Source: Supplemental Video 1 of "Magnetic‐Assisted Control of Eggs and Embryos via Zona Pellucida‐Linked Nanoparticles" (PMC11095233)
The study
The authors couple magnetic nanoparticles (0.365 µm) to recombinant oviductin (OVGP1), a protein of the oviduct that binds the zona pellucida, the coat around eggs and embryos. They test in pig and rabbit whether these particles (called NPOv) can be used to handle eggs and embryos with magnets, and whether they are safe.

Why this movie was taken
It belongs to the physical description of single NPOv-coated eggs exposed to a small neodymium magnet in PBS in a dish. The egg is probably porcine (about 150 µm); which of three magnets was used is not stated. It was filmed in bright field under a stereomicroscope, without fluorescence, and is shown as a screen recording of the Tracker software (in Spanish). Left: the video, with a large dark block that is presumably the magnet, dark ruled lines, magenta axes, a blue 5 mm calibration line and a red marker on the tracked object ("masa A"). Right: plots and a table of x and y position (mm) against time (s); these display the whole track from the start. Printed clock: 0 to 1.276 s, points about 0.035 s apart.

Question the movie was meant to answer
Does a coated egg change position near a magnet, and if so, how do its position and speed vary over time?

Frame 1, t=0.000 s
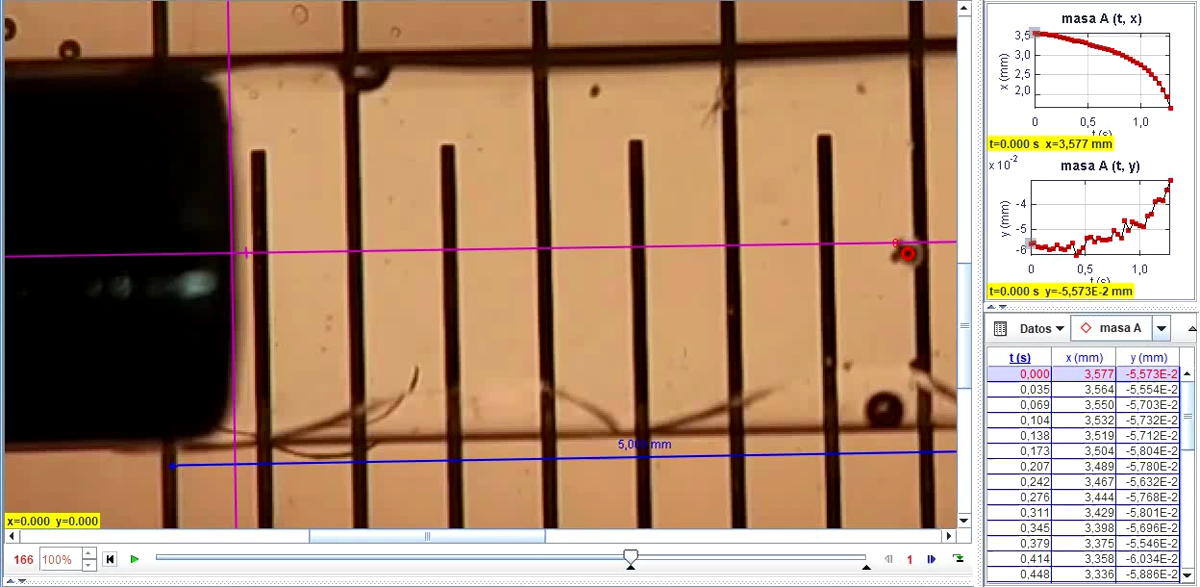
The system is a single egg, probably porcine, enclosed in its zona pellucida, a porous glycoprotein coat. In the oviduct, OVGP1 binds this coat after ovulation. Here recombinant OVGP1 serves as the anchor, holding 0.365 µm magnetic particles on the zona so that a pull on the particles should tow the whole egg. The egg has no means of swimming, so directed travel must come from outside: magnetic force, fluid flow or a tilted dish. At this size and speed, viscous drag from the PBS should balance the pull within milliseconds, so the egg's speed would report the force on its coat almost directly.

At clock zero, the egg lies about 3.6 mm from the axis origin set near the magnet's face, well clear of the magnet. A small dark clump sits on its magnet-facing side, possibly aggregated particles or adhering cells; bright field cannot tell which, nor resolve individual particles on the zona. One still cannot show motion, but the first table entries (3.577 to 3.564 mm in 0.035 s) give roughly 0.4 mm/s toward the magnet, so tracking probably starts with the egg already drifting. The full plot already shows x falling ever more steeply, as expected if the pull strengthens nearer the magnet.

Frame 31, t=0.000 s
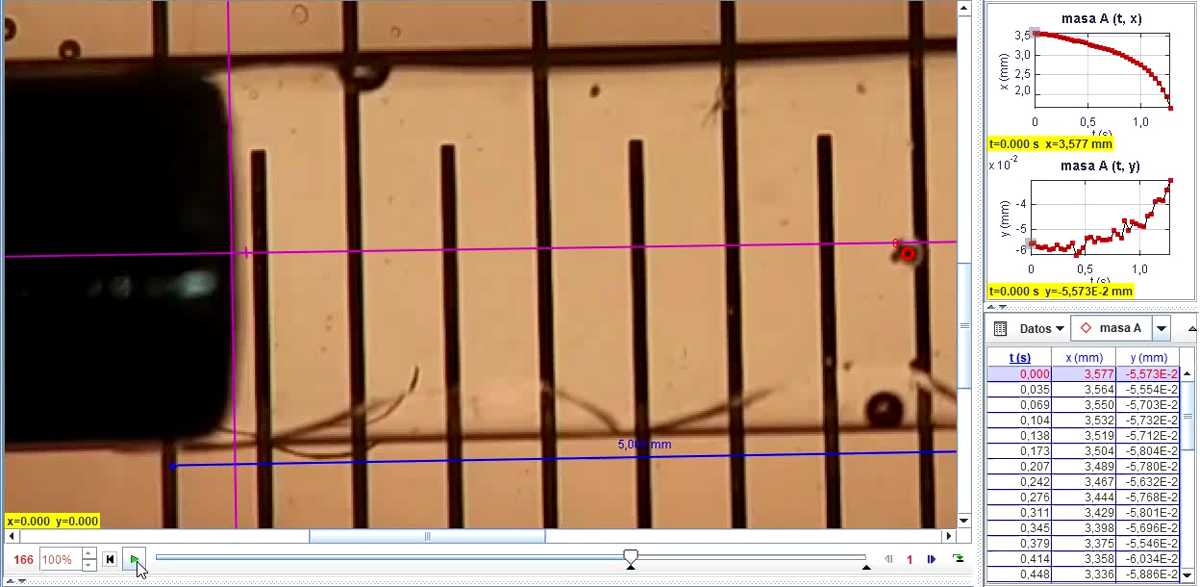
The egg has not moved because no experimental time has passed: the recording is still paused at clock zero, with the egg at x = 3.577 mm. Its stillness is therefore not evidence of rest, of adhesion to the dish or of a balance of forces.

The table already on display adds to the starting picture. The egg covers about 0.045 mm in the first 0.104 s (0.43 mm/s) and about 0.062 mm between 0.345 and 0.448 s (0.60 mm/s), so its approach quickens even while it is over 3 mm away. If Stokes drag in water-like PBS applies to a 150 µm sphere, the initial speed implies a net pull of roughly 0.6 nN, more if the egg drags near the dish floor. Over these entries, y wanders by only about 5 µm, far less than the egg's width and probably mostly tracking noise, so the early travel is almost straight toward the magnet. A steady background flow could still contribute.

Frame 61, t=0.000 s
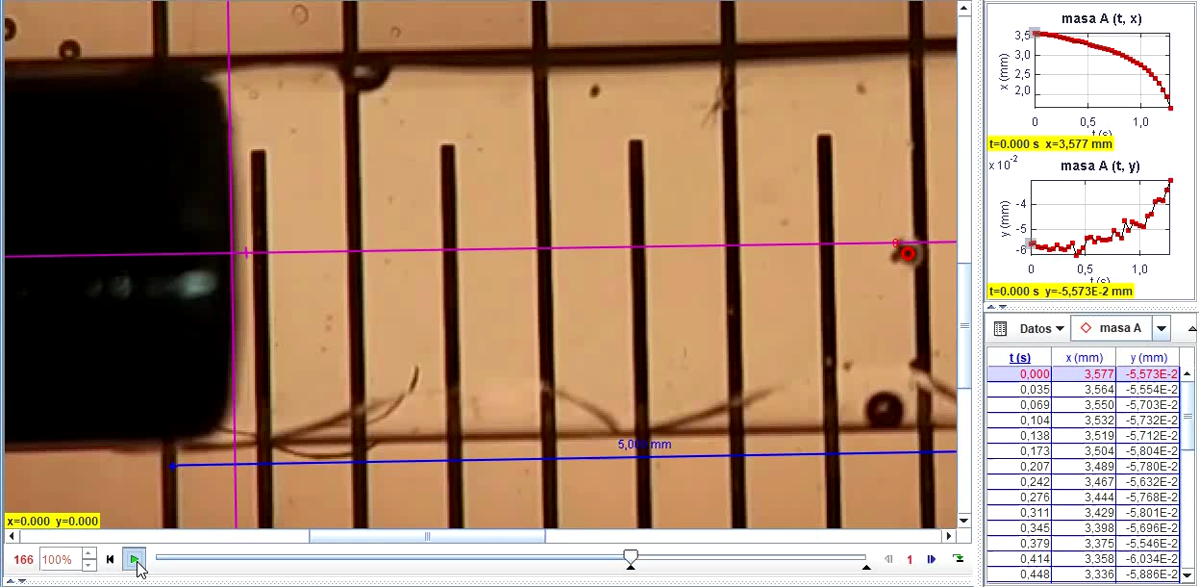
The egg has not changed: it is still at x = 3.577 mm with the clock at zero, and the dark clump still sits on its magnet-facing side. No experimental time has passed, so this adds nothing about the force on the zona or the egg's response.

Once playback starts, the specks and fibres around the egg offer a rough check on what moves it. If those free in the PBS stay put while the egg travels, bulk flow becomes less likely and a pull acting on the egg itself more likely. Debris stuck to the dish would be uninformative, and without an uncoated egg this check could not show that OVGP1 binding is what holds the particles on the zona.

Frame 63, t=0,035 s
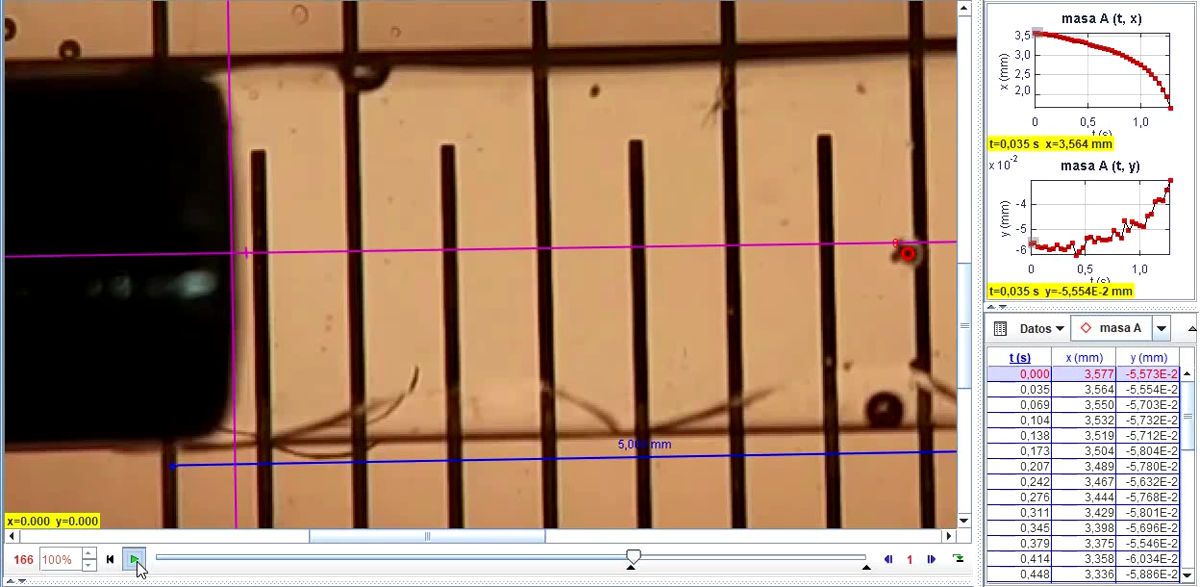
The egg has probably begun its drift toward the magnet, although only the tracker reports it: x falls from 3.577 to 3.564 mm. That 13 µm step, about 0.38 mm/s, is less than a tenth of the egg's diameter and somewhat less than the thickness of a pig zona, about 18 µm (PMC12652338). The video picture shows no clear shift, perhaps because it lags behind the readout. The recorded y changes by only 0.2 µm, so the step points almost straight at the magnet.

The next table steps are similar (14, 18, 13 and 15 µm), without a climb from zero. That suits an egg already moving at a drag-limited speed when tracking began, rather than one just released from rest.

The dark clump still sits on the magnet-facing side, with no visible rotation of the egg or distortion of the zona. So short a step cannot yet separate magnetic towing through the zona from flow carrying the egg.

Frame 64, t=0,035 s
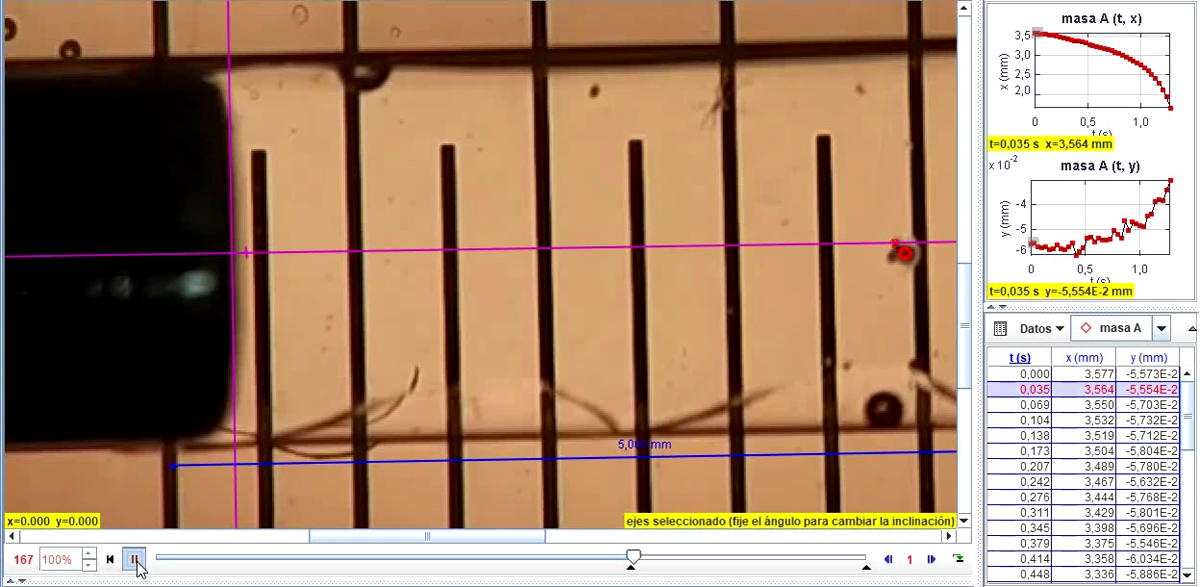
The egg, still in its zona, has now visibly taken its first short step toward the magnet. It has shifted by roughly the 13 µm the tracker gives (3.577 to 3.564 mm, about 0.38 mm/s). This confirms that the previous picture lagged behind its readout: it still showed frame 166, the clock-zero image.

The dark clump advances with the egg and keeps its place on the magnet-facing side, so it is probably attached to the zona rather than drifting alongside. If it holds magnetic particles, it could add to the pull and keep that side facing forward, but one step cannot show this.

The nearby specks, fibres and round bubble-like body do not shift measurably. That leans slightly against bulk flow, but they may be stuck to the dish, and the step is close to the image's resolution. The zona shows no visible distortion or egg rotation.

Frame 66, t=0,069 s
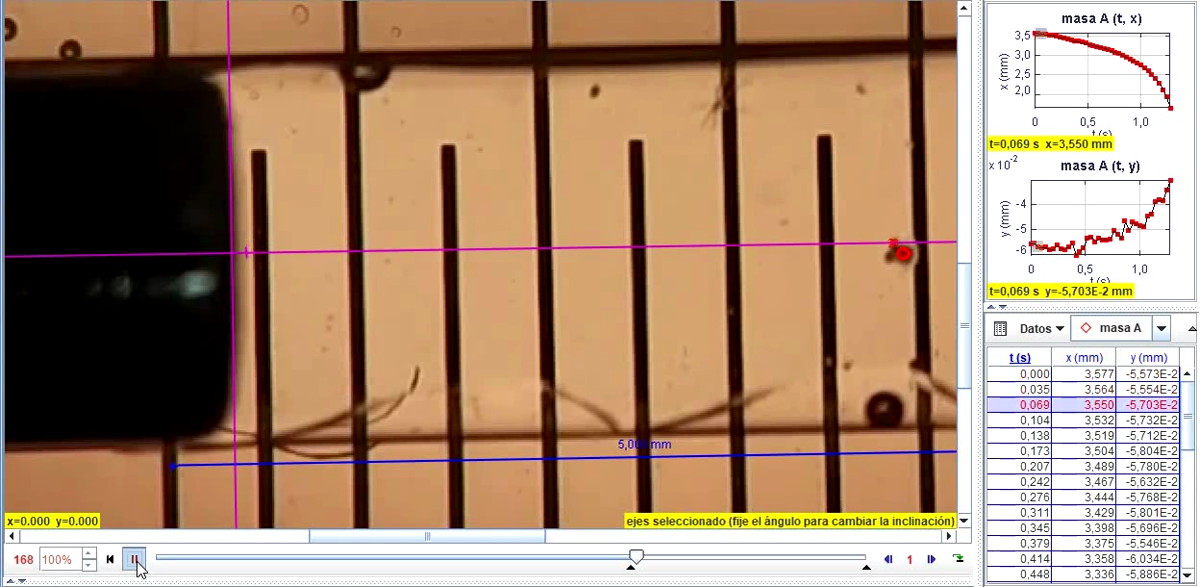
The egg keeps drifting toward the magnet at nearly the same pace. It advances another 14 µm (3.564 to 3.550 mm, about 0.41 mm/s), for a total of 27 µm, nearly a fifth of its diameter. The slight rise from 0.38 mm/s is not real evidence of acceleration, since a 1 µm tracking error alone changes the speed by 0.03 mm/s. A magnetic pull would probably strengthen by only a few percent over so short a step, so near-constant speed is what drag-limited towing predicts, though steady flow would look the same.

The dark clump again advances with the egg, which strengthens the case that it is attached. An egg rolling on the dish floor would turn only about 10° over this step, too little to tell rolling from gliding here. The surrounding specks again stay in place, but whether they are free in the PBS remains unknown. The 1.5 µm change in y is within tracking noise.

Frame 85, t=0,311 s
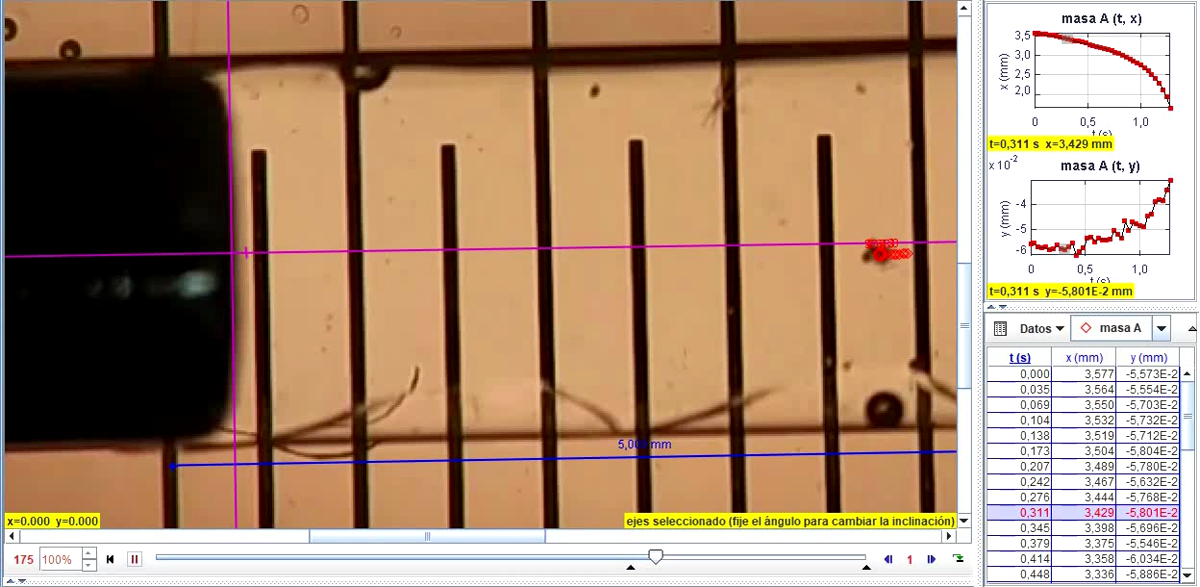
The egg is now gaining speed toward the magnet, probably because the pull on its coat strengthens as it nears. It travels 121 µm (3.550 to 3.429 mm), so its total path is now about one egg diameter. Its average speed rises from 0.39 mm/s in the first 0.069 s to 0.44 and then 0.54 mm/s. Single steps vary from 13 to 23 µm, so only these averages are meaningful. Under Stokes drag, 0.54 mm/s implies roughly 0.8 nN. The rise is steep for an egg only about 4% closer to the origin, so easing contact with the dish or tracking error may contribute.

The dark clump stays at the leading edge. Free rolling since the last note would have turned the egg about 90° and carried the clump underneath, so the egg is more likely gliding, with its zona towed clump-first. If the clump is magnetic, it could hold that orientation. Nearby specks and the bubble-like body stay put, and steady uniform flow alone would not explain the acceleration.

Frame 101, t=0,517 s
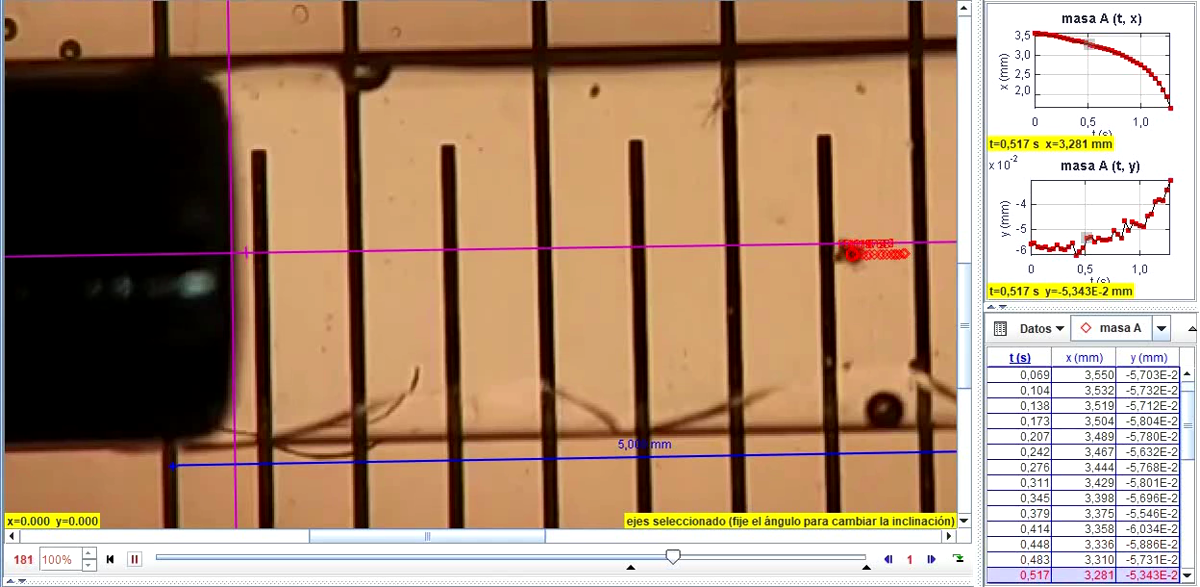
The egg keeps speeding up, covering 148 µm (3.429 to 3.281 mm) in 0.206 s. This 0.72 mm/s average, up from 0.54, raises the Stokes estimate of the net pull to about 1.0 nN. The total path is now about two egg diameters. Steps range irregularly from 17 to 31 µm, so the fast first step is not a separate burst.

The magnet stays still, so its own motion does not explain the gain. Speed has nearly doubled since the start, though the egg is only about 8% closer to the origin. Tracking error now looks a less likely cause of this steep rise. Besides a strengthening field gradient, the egg may be losing drag by lifting off the floor, or local flow may be helping it; the side of the dish is not visible.

The clump still leads, although free rolling would have turned the egg about 110°, which further favours gliding. The 5 µm net y change remains close to noise.

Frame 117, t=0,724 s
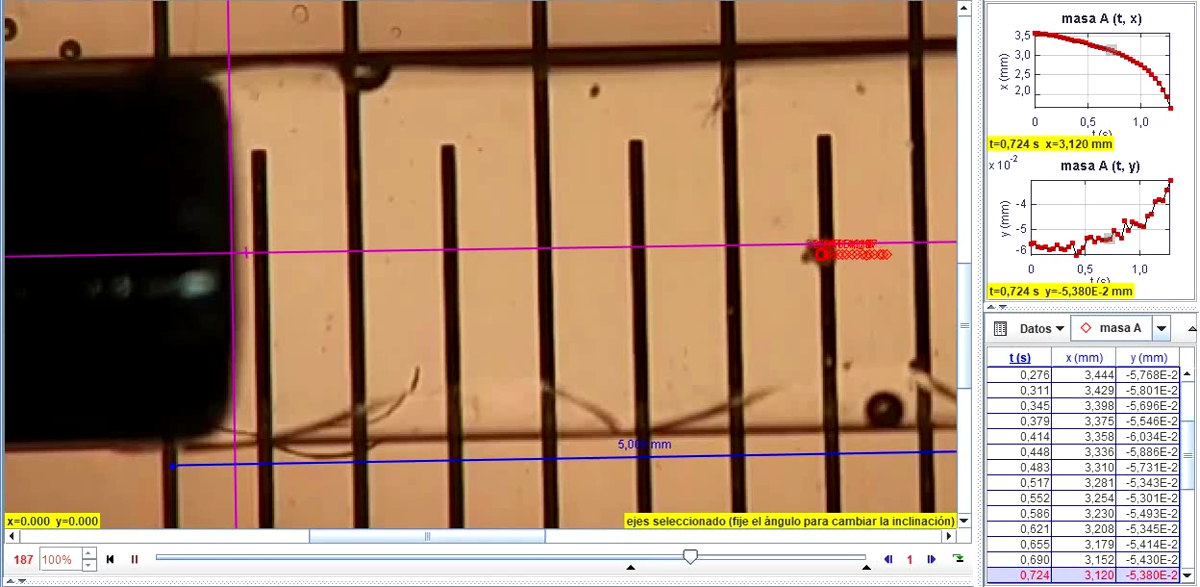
The egg is still being drawn toward the magnet and gaining speed, probably because drag balances a pull on its coat that grows with every step. It travels 161 µm (3.281 to 3.120 mm), averaging 0.70 mm/s in the first half of the interval and 0.85 in the second, or roughly 1.1 nN overall by the Stokes estimate. The total path is now about three egg diameters. The small dip in step size (27, 24, 22 µm, then up to 32) comes as the egg overlaps a ruled line, where tracking contrast is poor, so it is probably not a real slowing.

Speed has about doubled for a 13% approach. I may have leaned too readily on lost floor drag: if the particles magnetise in proportion to the field, force follows field times gradient, which can rise this steeply near a small magnet.

The clump emerges past the line still leading, despite a path equal to about 120° of free rolling. Most specks stay put, but one ahead of the egg, to the side of its path, shifts about 20 µm toward the magnet. That is only an eighth of the egg's travel, so flow as uniform as that could not be carrying the egg.

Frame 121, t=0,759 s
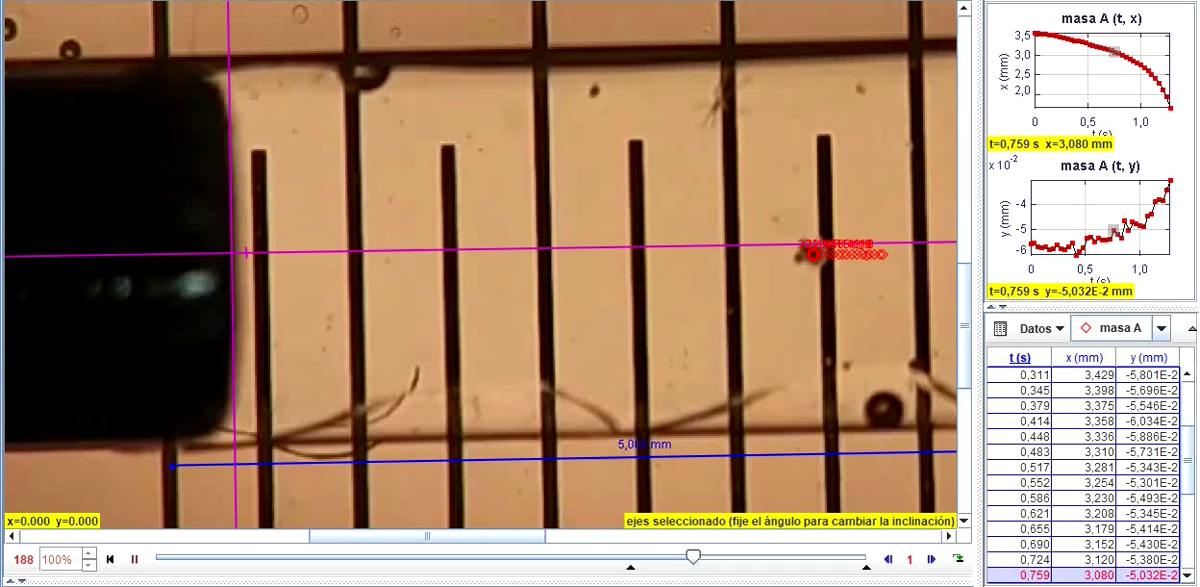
The egg makes its longest step so far toward the magnet, 40 µm (3.120 to 3.080 mm). This fits a still-growing pull on the particles held at its zona. That step alone gives about 1.2 mm/s, but the egg is just emerging from a ruled line, which could bias its tracked centre. The last three steps (27, 32 and 40 µm) average a safer 0.96 mm/s, or about 1.4 nN by the Stokes estimate.

Speed has more than doubled for a 12% closer approach, roughly a sixth-power rise. I was too quick to credit this to field times gradient: a small dipole magnet gives at most a seventh-power force law measured from its centre, and a gentler one measured from its face. Easing floor drag or local flow therefore remains possible.

The clump still leads, without visible rotation. The faint speck ahead of the egg moves no more than about 7 µm in this step, but it has crept some 45 µm toward the magnet since the start, so it is probably free in the PBS. The 3.5 µm y change is close to noise.

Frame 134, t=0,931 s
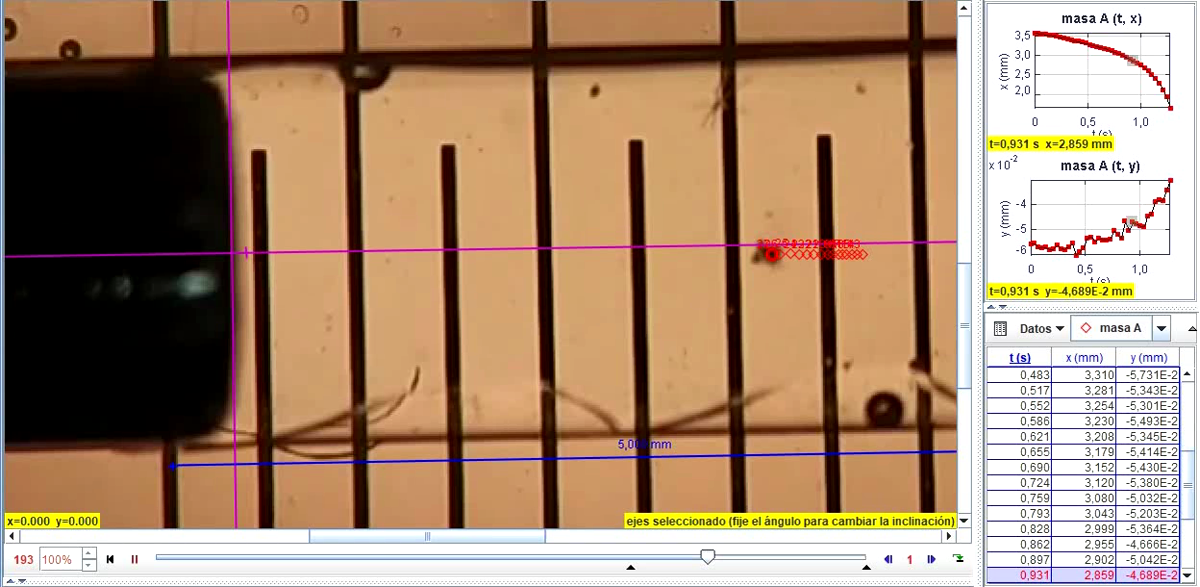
The egg is being towed toward the magnet faster still, as expected if the pull on its coat outgrows the drag from the PBS. It covers 221 µm (3.080 to 2.859 mm), averaging 1.17 mm/s over the first two steps and 1.36 over the last three. The whole interval implies roughly 1.8 nN by the Stokes estimate. The egg has now cleared the ruled line, yet steps of 37 to 53 µm persist, so the 40 µm step I suspected of tracking bias was probably mostly real.

Speed has risen about 3.5-fold for a 20% approach. This is still too steep to credit confidently to the magnet alone, so reduced floor drag may help. As the egg draws level with the faint speck, about 0.2 mm aside, the speck is pushed some 25 µm away from the path and carried about 35 µm toward the magnet. A free speck should move this way in fluid displaced by a towed egg, so the egg probably drives this flow rather than rides it. In the first 0.5 s, before the egg came near, the speck had crept only about 17 µm.

The clump still leads after a path equal to about 170° of free rolling, strengthening the case for gliding. I called the y changes noise, but together they suggest a drift of nearly 10 µm toward the axis, barely 1% of the path.

